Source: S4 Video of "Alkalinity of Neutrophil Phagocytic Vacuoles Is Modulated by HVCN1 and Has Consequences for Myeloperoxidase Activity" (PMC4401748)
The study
The authors use the ratiometric pH dye SNARF to measure pH in single phagocytic vacuoles and in the cytosol of human, wild-type mouse and Hvcn1-/- mouse neutrophils taking up particles. Hvcn1 encodes a proton channel.

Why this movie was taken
It follows Hvcn1-/- mouse neutrophils, purified from peripheral blood, given opsonised, heat-killed Candida albicans. Both the Candida and the neutrophil cytosol carry SNARF. Confocal, 63x oil objective, excitation 555 nm, emission collected at 560-600 nm and above 610 nm; the ratio of long to short wavelength rises with pH, so a shift towards red means more alkaline and a shift towards yellow-green (inferred from the display) less alkaline. Single panel, opening with a title card; explanatory text is overlaid on some frames. The methods give one image per minute for 30-60 min at 37°C for time courses; the interval for this file is not stated separately. No clock or scale bar is seen in the frames supplied; many frames are repeats.

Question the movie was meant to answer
What happens to the Candida, the vacuole and the SNARF colour of particle and cytosol over time in neutrophils lacking Hvcn1?

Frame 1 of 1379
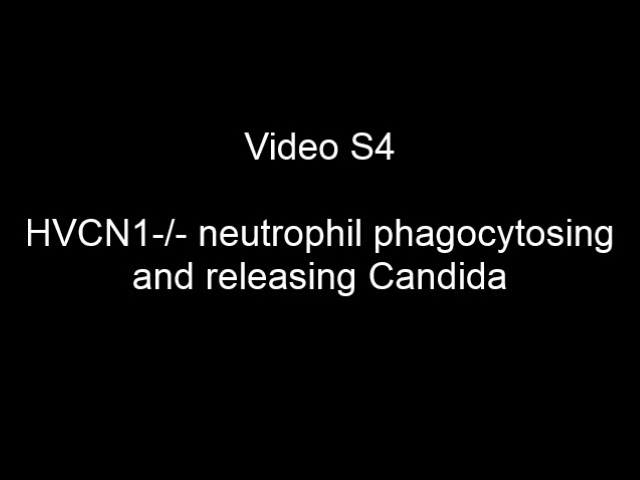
A neutrophil engulfs an opsonised particle when its Fc and complement receptors bind the coat and drive actin-rich membrane around it, sealing the particle into a phagocytic vacuole into which granules empty. NADPH oxidase (NOX2) then assembles on the vacuole membrane and passes electrons from cytosolic NADPH to oxygen inside. This leaves protons and net positive charge in the cytosol, while superoxide and its products consume protons in the vacuole. In normal neutrophils, Hvcn1 proton channels carry much of the compensating charge, which restrains both cytosolic acidification and vacuolar alkalinisation.

These mouse cells lack Hvcn1, so other ions must balance more of the electron current. I would expect the vacuole to become unusually alkaline and the cytosol to acidify; if potassium or another osmotically active ion substitutes for protons, the vacuole may also swell. SNARF on the heat-killed Candida reports vacuolar pH once the particle is enclosed, and SNARF in the neutrophil reports cytosolic pH. Because the yeast is dead, it cannot grow its way out or actively change the pH.

No cell is visible yet, so the starting state of neither compartment can be judged. The title card announces that a neutrophil will take up and then release Candida, but that remains to be seen.

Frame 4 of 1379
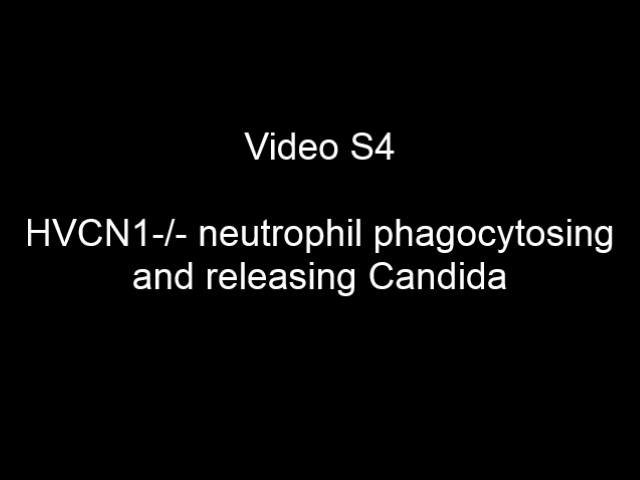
No neutrophil or Candida is in view yet; the title card is unchanged, so this interval says nothing about uptake, vacuolar pH or cytosolic pH, and no biological time can be read from it.

The announced release does sharpen what to look for once cells appear. A neutrophil could lose a particle by fusing the vacuole back with its surface membrane, by never having fully sealed the phagocytic cup, or by rupturing. SNARF should help separate these: a sealed vacuole can hold a pH different from the medium, so a Candida that turned alkaline inside the cell should drift back toward its starting ratio once it is exposed to the buffered medium. A ruptured cell would instead probably lose its cytosolic SNARF, while a cell that expelled its particle intact should keep it.

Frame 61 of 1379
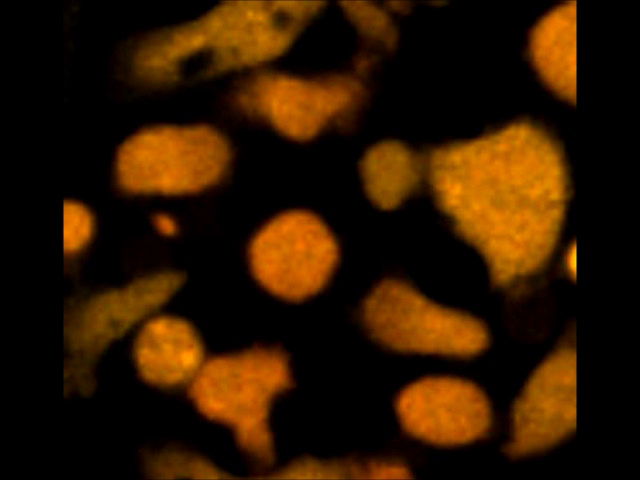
The Hvcn1-/- neutrophils come into view with SNARF held in their cytosol, so their membranes are intact. Several are elongated or drawn into lobes and points, the shape of actin-driven polarising cells, while others are rounded. The small oval body joined by a faint bridge to the largest cell is probably another neutrophil, small or only partly in the section: its signal is cell-like, no brighter than that of its neighbours and much dimmer than a labelled yeast would be expected to be. A more likely free Candida is a small, bright, low-ratio body cut by the field edge just beyond the largest cell. No particle has been engulfed here.

The SNARF ratio varies among neutrophils, the oval cell and the spread cell at the upper edge being among the lowest, perhaps from different activation or dye loading, so each cell is best compared with itself. The spread cell has SNARF-free cavities, possibly vacuoles, but their contents are unknown. With one cell image so far, no pH change can be claimed.

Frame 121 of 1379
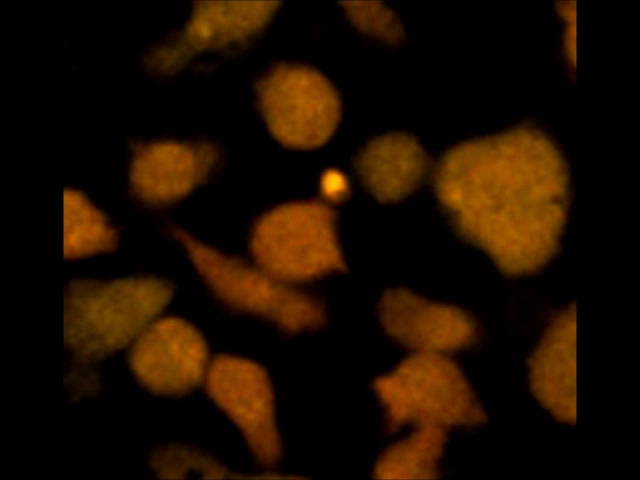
A small, SNARF-bright particle, probably a Candida, has now reached the central Hvcn1-/- neutrophil. The cell, round until then, has drawn out two points with a concave face between them, and the particle sits against one of the points. Opsonin receptors binding the coat would trigger local actin assembly like this, but the cell could also simply be polarising to crawl. The particle is still outside, with a lower SNARF ratio than this cell's cytosol, which gives a baseline before any vacuole forms. The oval body beside the largest cell is far larger and dimmer than this yeast, which fits its being a cell.

The neighbours are motile too. One sends a thin process past the central cell, and its thicker body then occupies that path. Signal dims in nearly all cells together, so I would not read it as cytosolic acidification; bleaching, focus or display scaling could explain it.

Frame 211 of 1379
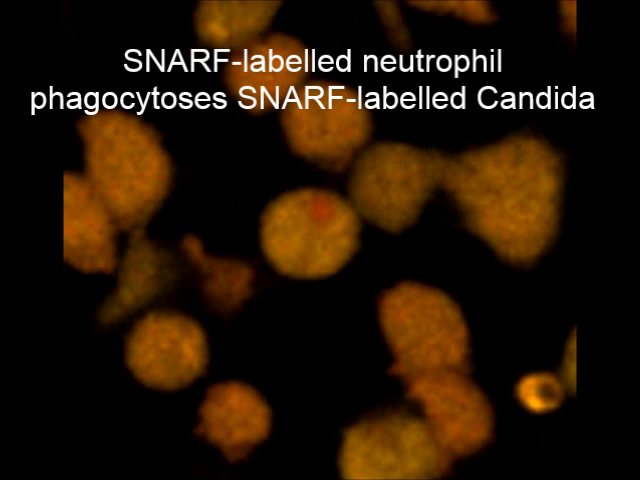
The central Hvcn1-/- neutrophil has taken up the Candida, and the pH of particle and cytosol is now moving in opposite directions. The particle vanishes from the cell's surface as the cell loses its points and rounds up. It is hidden at first, probably out of the focal plane or masked by cytosolic SNARF. A small high-ratio spot then appears inside, near the side where contact was made, and is most likely that Candida, now in a strongly alkaline vacuole.

Over the same period this cell's cytosol shifts progressively to a lower ratio, while most neighbours do not, which favours real acidification over bleaching or display scaling. Both changes fit NOX2 activity without Hvcn1: protons are consumed in the vacuole and left behind in the cytosol. The oxidase itself is not imaged.

Another probable Candida, ring-like with label around its edge, appears outside the cells and keeps a low ratio, so the alkaline shift seems to depend on enclosure. No obvious vacuolar swelling is resolved.

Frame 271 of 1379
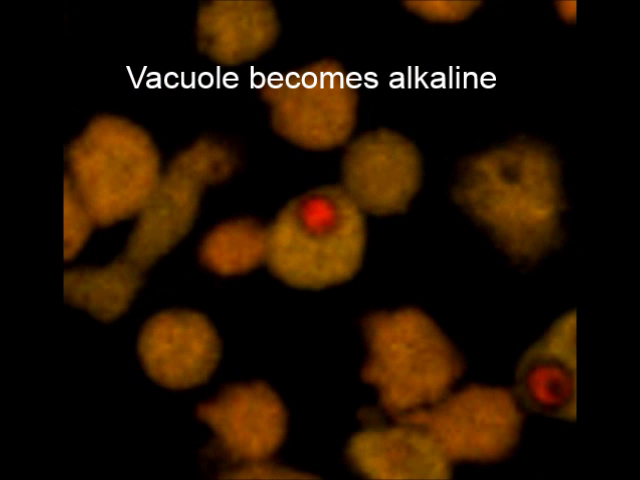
The central Hvcn1-/- neutrophil's vacuole is strongly alkaline, and a second uptake shows the order of events. At the edge of the field, another neutrophil surrounds the ring-like Candida, which at first keeps its low ratio inside a SNARF-free rim and turns strongly high-ratio only by the next distinct image. Alkalinisation therefore follows envelopment, probably once the cup seals and NOX2 consumes protons faster than they are replaced. This is better evidence than the first uptake, where the particle was briefly hidden.

The central Candida's ratio also rises further, though its larger, brighter profile partly reflects better focus, since dead yeast cannot grow. A dark rim now separates it from the cytosol, probably vacuolar fluid: this may be early swelling, but a focal shift could also reveal it. That cell's cytosol falls no further and holds at its new low ratio, below most particle-free neighbours, while the particle is still climbing. Cytosolic acidification may therefore have been held early by other proton extrusion, such as Na+/H+ exchange, while NOX2 kept running. The partner cell's cytosol was already low, so its acidification cannot be tied to this uptake.

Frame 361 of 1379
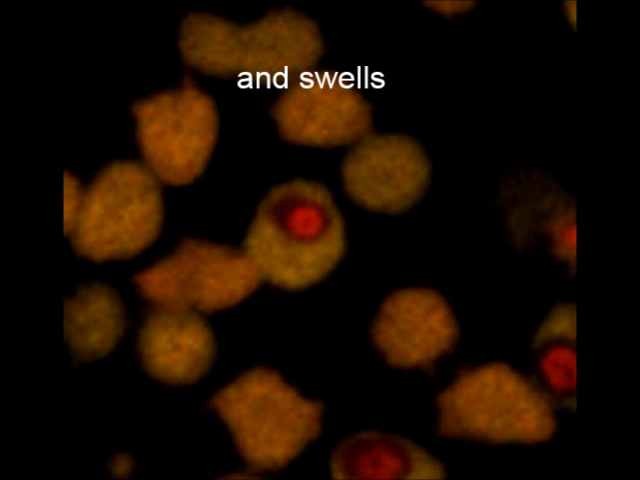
The central Hvcn1-/- neutrophil's vacuole is now swelling: the SNARF-poor space around the Candida widens step by step, mostly on one side, while the particle itself does not grow. This supports my earlier suggestion of early swelling over a focal shift, especially as a neutrophil at the lower edge shows a strongly high-ratio Candida and then a similarly enlarged vacuole. Without proton channels, other cations such as potassium probably balance more of NOX2's electron current. Unlike protons, which are consumed, these ions accumulate and draw in water. The faint high-ratio signal in the lumen may be dye shed from the yeast, or blur.

The Candida stays strongly alkaline, and all three neutrophils with clear alkaline vacuoles have low-ratio cytosol. Some cells without a visible particle do too, so acidification is not exclusive to visible uptake. At the far edge, a bright low-ratio particle beside a faint cell is followed by a high-ratio one, probably a further uptake, though its enclosure is not resolved.

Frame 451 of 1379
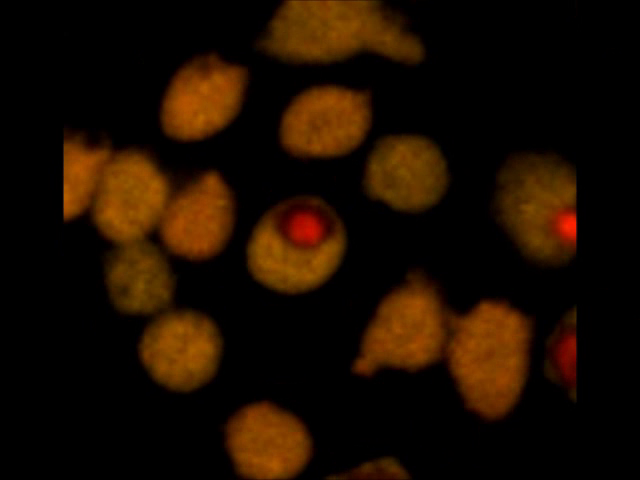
The central Hvcn1-/- neutrophil now seems to hold its vacuole in a swollen, strongly alkaline state: the Candida keeps its high ratio, but the SNARF-poor space around it no longer clearly widens. Ion and water entry may have slowed, or expansion may lie outside this optical section. Persistent alkalinity fits continued NOX2 activity, though a sealed vacuole that regains protons slowly would look the same.

The cell smooths and rounds while the vacuole lies against its periphery, leaving only a thin rim of cytosol there. That closeness could favour later release, but the rim still separates the vacuole from the medium, and retained cytosolic SNARF shows the cell is intact. Its cytosol shows no clear further acidification.

Particle-free, higher-ratio neighbours keep extending points and crawling while this cell stays put, perhaps because activation or acidification alters its actin. At the far edge, the formerly faint neutrophil comes into focus with low-ratio cytosol beside its high-ratio Candida, strengthening the case for uptake, although the field cuts off the vacuole.

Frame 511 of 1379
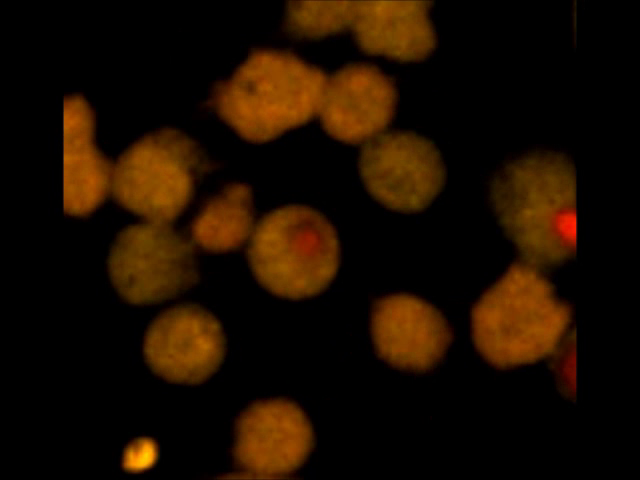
The central Hvcn1-/- neutrophil still holds its Candida, and the vacuole has probably moved partly out of the optical section rather than shrunk or opened. The particle dims and its SNARF-poor surround narrows and blurs while more cytosolic signal covers that region, as expected if the rounded cell rolls or the vacuole shifts in depth. Real loss of vacuolar water is possible, but would not by itself explain the dimmer, blurred particle. Its ratio stays well above the cytosol's, so I would not read the muted signal as falling pH. The cell keeps its cytosolic SNARF. Its acidification has stopped deepening and the cytosolic ratio edges up a little, though it remains below most neighbours, so proton removal may be starting to outpace production.

A free Candida now in focus at the lower edge is bright and low-ratio, while the far-edge neutrophil's particle remains strongly alkaline. Yeast outside cells has therefore not drifted alkaline with time, which strengthens the link to enclosure. Higher-ratio neighbours keep changing shape, and one now touches the central cell without visibly affecting its vacuole.

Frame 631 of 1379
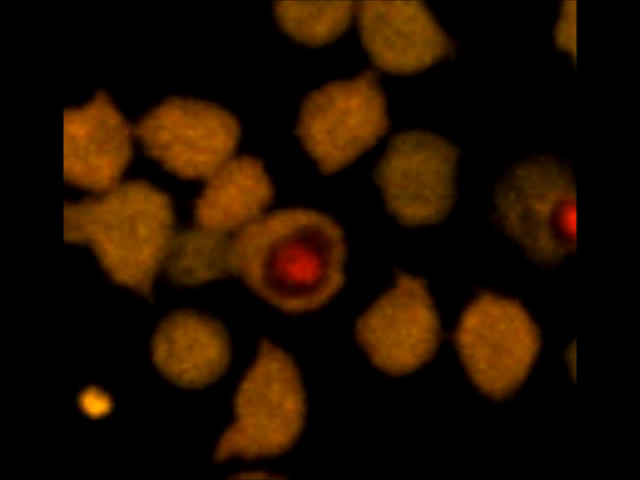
The central Hvcn1-/- neutrophil still holds its Candida in a swollen, alkaline vacuole, which supports my reading that the vacuole had shifted in depth rather than collapsed. It widens in section, narrows again, then returns as a broad SNARF-poor space around a bright, high-ratio particle. Such reversals suggest a turning cell or moving vacuole more than pulses of water entry. The large final profile may include further swelling, but one optical plane cannot give its volume.

This cell's cytosol now recovers fully from its acidification: its ratio draws level with that of particle-free neighbours and ends slightly above it, including in thick cytosol away from the vacuole. Several low-ratio cells stay low, arguing against display scaling. Probably proton extrusion now outpaces production as NOX2 slows; in other work on Hv1-deficient neutrophils, Na+/H+ exchange masks the acidification (PMC7961965). The alkaline vacuole could persist if protons re-enter slowly without Hvcn1.

Only a thin cytosolic rim separates the vacuole from the medium on one side, but no release has occurred. The free Candida keeps its low ratio.

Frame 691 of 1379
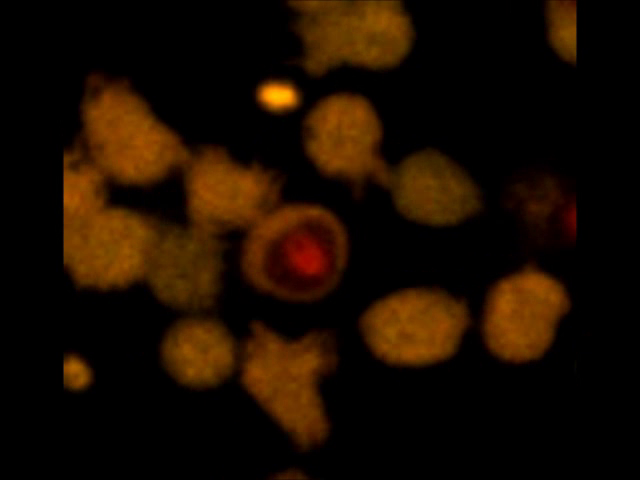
The central Hvcn1-/- neutrophil keeps its Candida in a sealed, alkaline vacuole that now takes up about half of the cell's section and leaves the cytosol as a ring, thinnest on one side. The cell has lost its remaining point and become nearly round, as a large fluid-filled vacuole and reduced actin protrusion would probably make it. The particle dims slightly but keeps its high ratio. The faint high-ratio haze in the lumen persists, again either shed dye or blur.

The cytosol has gone past recovery: its ratio is now above that of nearly all particle-free neighbours even where the ring is thickest. Haze from the vacuole may add a little, but the evenness of the shift across that thicker part argues that the cytosol itself is turning alkaline, probably because proton extrusion now exceeds production.

The far-edge neutrophil's cytosol fades and its ratio rises as its alkaline particle also dims. Movement out of the focal plane fits both dimming signals, but dye leakage from a failing cell remains possible, and so faint a ratio is unreliable.

Another free Candida appears among the crawling neutrophils, bright and low-ratio, further tying the alkaline shift to enclosure. No release has occurred.

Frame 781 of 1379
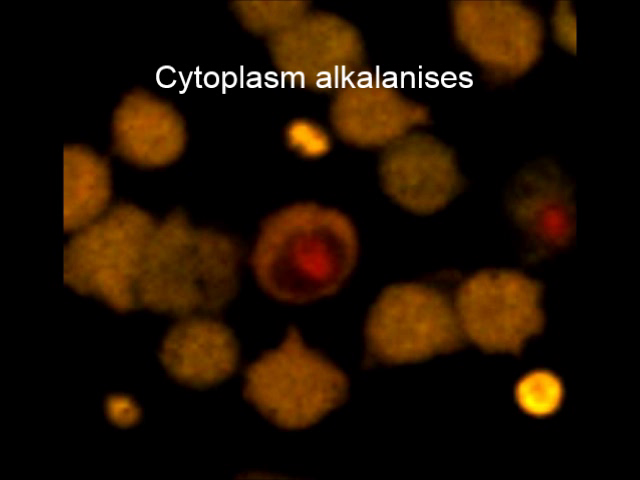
The central Hvcn1-/- neutrophil's cytosol continues to alkalinise: its SNARF ratio is now plainly above that of particle-free neighbours, matching the authors' overlay. The shift is even across the thicker cytosol away from the Candida, and several neighbours keep low ratios, so vacuolar blur or display scaling is unlikely to explain all of it. Proton extrusion probably still exceeds production as NOX2 slows; base leaking from the alkaline vacuole is another possibility. The vacuole remains large and enclosed, with its Candida still strongly alkaline.

The cell briefly stretches to one side with a small rounded body against it, then rounds again as that body disappears. This could be a bleb, or a section through the neighbour that had been touching it.

The far-edge neutrophil reappears with low-ratio cytosol around its alkaline particle, so its earlier fading and apparent ratio rise were more likely focal than a sign of dye leakage. Free Candida, including a bright newcomer, keep low ratios. No release has occurred.

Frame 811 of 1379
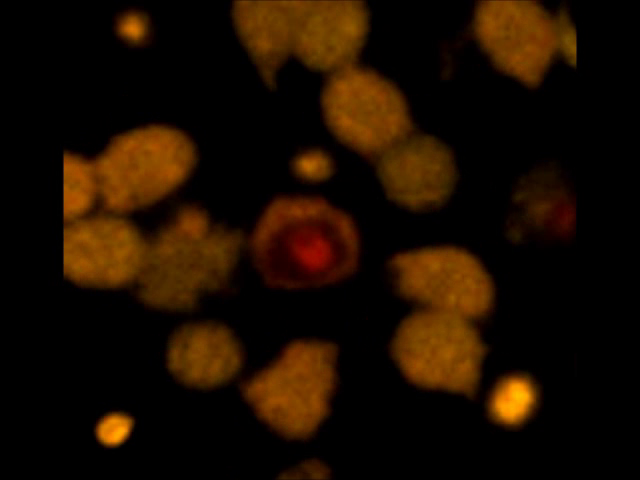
The central Hvcn1-/- neutrophil's cytosol continues to alkalinise, with a SNARF ratio now more clearly above that of its particle-free neighbours. The shift shows all round the rim, including the corners farthest from the Candida, although haze from the bright particle may add to it where the rim is thin. Proton extrusion probably still outpaces production, but the cytosolic signal is also somewhat dimmer, so early membrane damage letting in medium and losing dye is now a possibility to watch. The Candida stays strongly alkaline within a large vacuole, so its lumen has not mixed freely with the medium.

The cell changes from round to angular, flattened where the cytosolic rim is thinnest. This could be renewed cortical contraction or a cell deforming around its vacuole; no release is visible.

Particle-free neighbours keep reshaping and crawling. One lies close to a free Candida without engulfing it, and the free yeast remain low-ratio.

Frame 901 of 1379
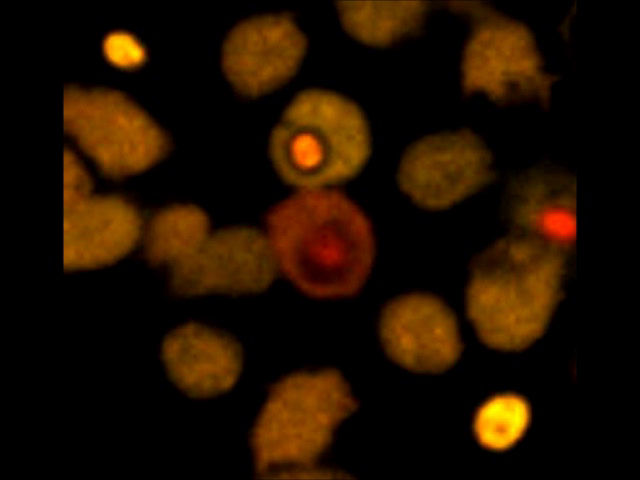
A second neutrophil now engulfs the free Candida that lay beside the central cell, giving the cleanest view yet of how quickly the pH changes begin. This neighbour crawls up to the low-ratio yeast, then encloses it with only a narrow SNARF-poor space around it. By the first image showing it inside, the Candida's ratio has risen, though it remains below that of older vacuoles, while the host's own cytosol has dropped to a lower ratio than before uptake. Free Candida stay low-ratio, so NOX2 has probably just started consuming vacuolar protons and leaving others in the cytosol. The tight vacuole suggests that alkalinisation precedes the larger swelling.

The central neutrophil's cytosol becomes still more alkaline, now nearly uniformly, which makes haze from its yeast a weaker explanation. Its vacuole narrows in section and its Candida dims without losing its high ratio; a depth shift could explain both, though some fluid loss is possible. It has not released the yeast.

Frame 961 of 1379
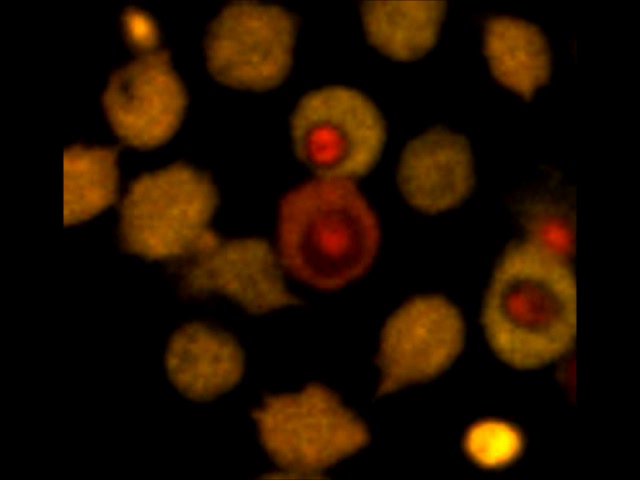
The second neutrophil's vacuole completes most of its alkaline shift quickly: its Candida, intermediate when first seen inside, is strongly high-ratio by the next distinct image and then holds there. The SNARF-poor space stays narrow while the host cytosol remains low-ratio, which strengthens the view that NOX2 raises vacuolar pH before any large swelling.

A third neutrophil, near the far-edge cell, now also holds a high-ratio Candida, in an already roomy vacuole. A faint ring and particle precede it, and its cytosol shifts lower, as oxidase activity would predict. The particle's apparent rise is less secure, because cytosol above or below could have masked an older vacuole coming into focus.

The central cell keeps its Candida, and its cytosol remains strongly alkaline. Its vacuole widens in section again, favouring the depth shift I suggested over fluid loss. Another neutrophil extends a process to a still low-ratio free Candida, probably making first contact.

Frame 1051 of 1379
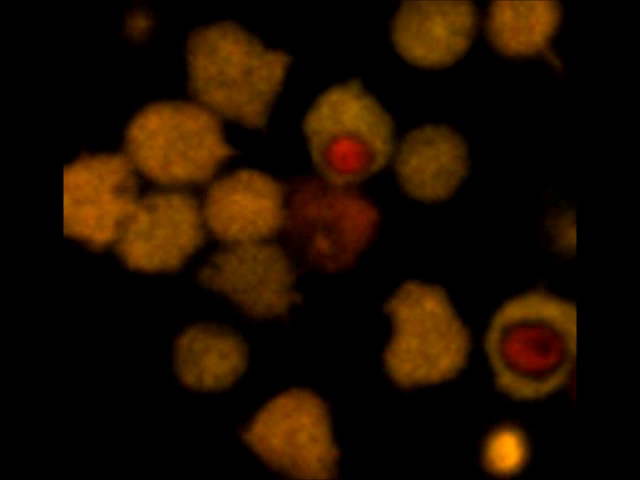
The central Hvcn1-/- neutrophil abruptly loses its swollen, alkaline vacuole, probably by emptying or collapse. After holding a roomy vacuole with a strongly high-ratio particle, the cell becomes ragged by the next distinct image, with only a dim patch of lower ratio where the yeast had been. Earlier depth shifts never erased the vacuole's high ratio or crumpled the cell, so refocusing alone fits poorly. A small spot then sharpens within the cell's outline, lower in ratio than the cytosol and probably the yeast, now without its alkalinity. No yeast is seen outside. The cytosol dims but keeps a high ratio, arguing against immediate, complete lysis, though membrane leakage is plausible.

At the far edge, the long-alkaline particle also dims, and a weak low-ratio signal takes its place as its host's cytosol fades from view. That may be a second vacuole losing alkalinity, or a free yeast replacing it.

The second neutrophil still holds a strongly alkaline yeast in a tight vacuole, so the change is not general. High-ratio signal now fills more of the third cell's vacuole, perhaps from shed dye or better focus. The neutrophil that touched a free Candida moves away without engulfing it, so contact alone did not commit it to uptake.

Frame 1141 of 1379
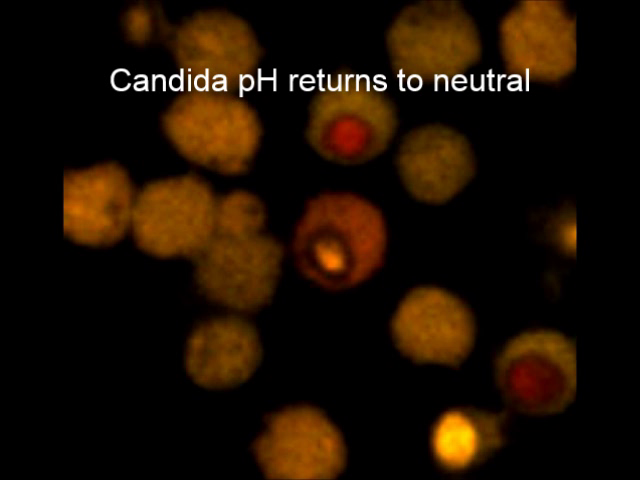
The central Hvcn1-/- neutrophil's Candida has lost its alkalinity but has not left the cell. The yeast comes into focus in a compact SNARF-poor space, ringed by cytosol in this plane. Its ratio is now below the cytosol's and drifts lower still, ending above that of free yeast but far below its alkaline state, consistent with the authors' "neutral" label.

The steep fall came with the sudden loss of the swollen vacuole. That favours the vacuole opening to the buffered medium, perhaps by fusing with the plasma membrane outside this plane, and losing fluid. Venting into the more alkaline cytosol would not explain so low a ratio. Rapid proton entry after NOX2 stopped remains possible.

The cell has rounded and its cytosolic SNARF is bright again, so it has not lysed. Its cytosol stays more alkaline than its neighbours', though the ratio has begun to ease.

Yeast in the second and third neutrophils remain high-ratio, so this is not a change of the whole field. It may not be unique, however: a bright low-ratio yeast now sits where the far-edge neutrophil's alkaline particle was, with only a faint haze of cell around it. Either that vacuole also lost its alkalinity as its host failed or left focus, or a free yeast has taken the place.

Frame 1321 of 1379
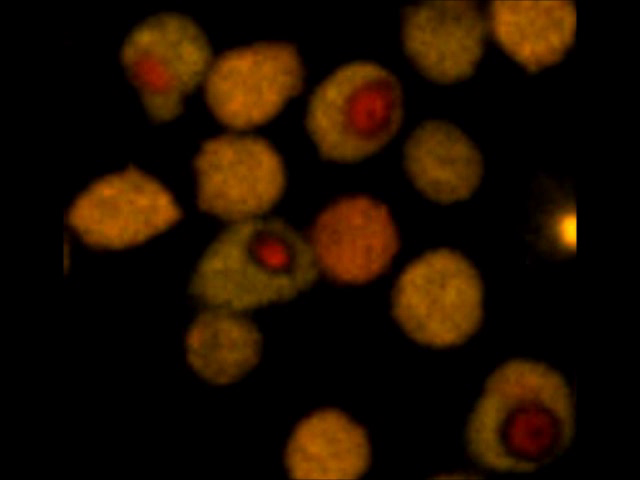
The central Hvcn1-/- neutrophil has now released its Candida, and a neighbour has re-engulfed it and made it alkaline again. The low-ratio yeast moves to the cell edge facing that neighbour, drops out of view, then appears inside the neighbour in a SNARF-poor space, still low-ratio. By the next distinct image it is strongly high-ratio. Its dye therefore still responds to pH, so the earlier fall was not dye failure. This supports vacuole opening before expulsion, though the exit itself was not caught and close cell-to-cell transfer is possible.

The neighbour's cytosol shifts lower by the time the yeast appears inside, before the yeast turns alkaline, consistent with NOX2 starting up and leaving protons behind. The releasing cell stays round, SNARF-filled and alkaline, so it expelled the yeast without obvious lysis.

A free Candida near the upper edge also becomes high-ratio inside a low-ratio neutrophil. The third neutrophil probably takes up the yeast beside it, seen only as a blurred internal patch.

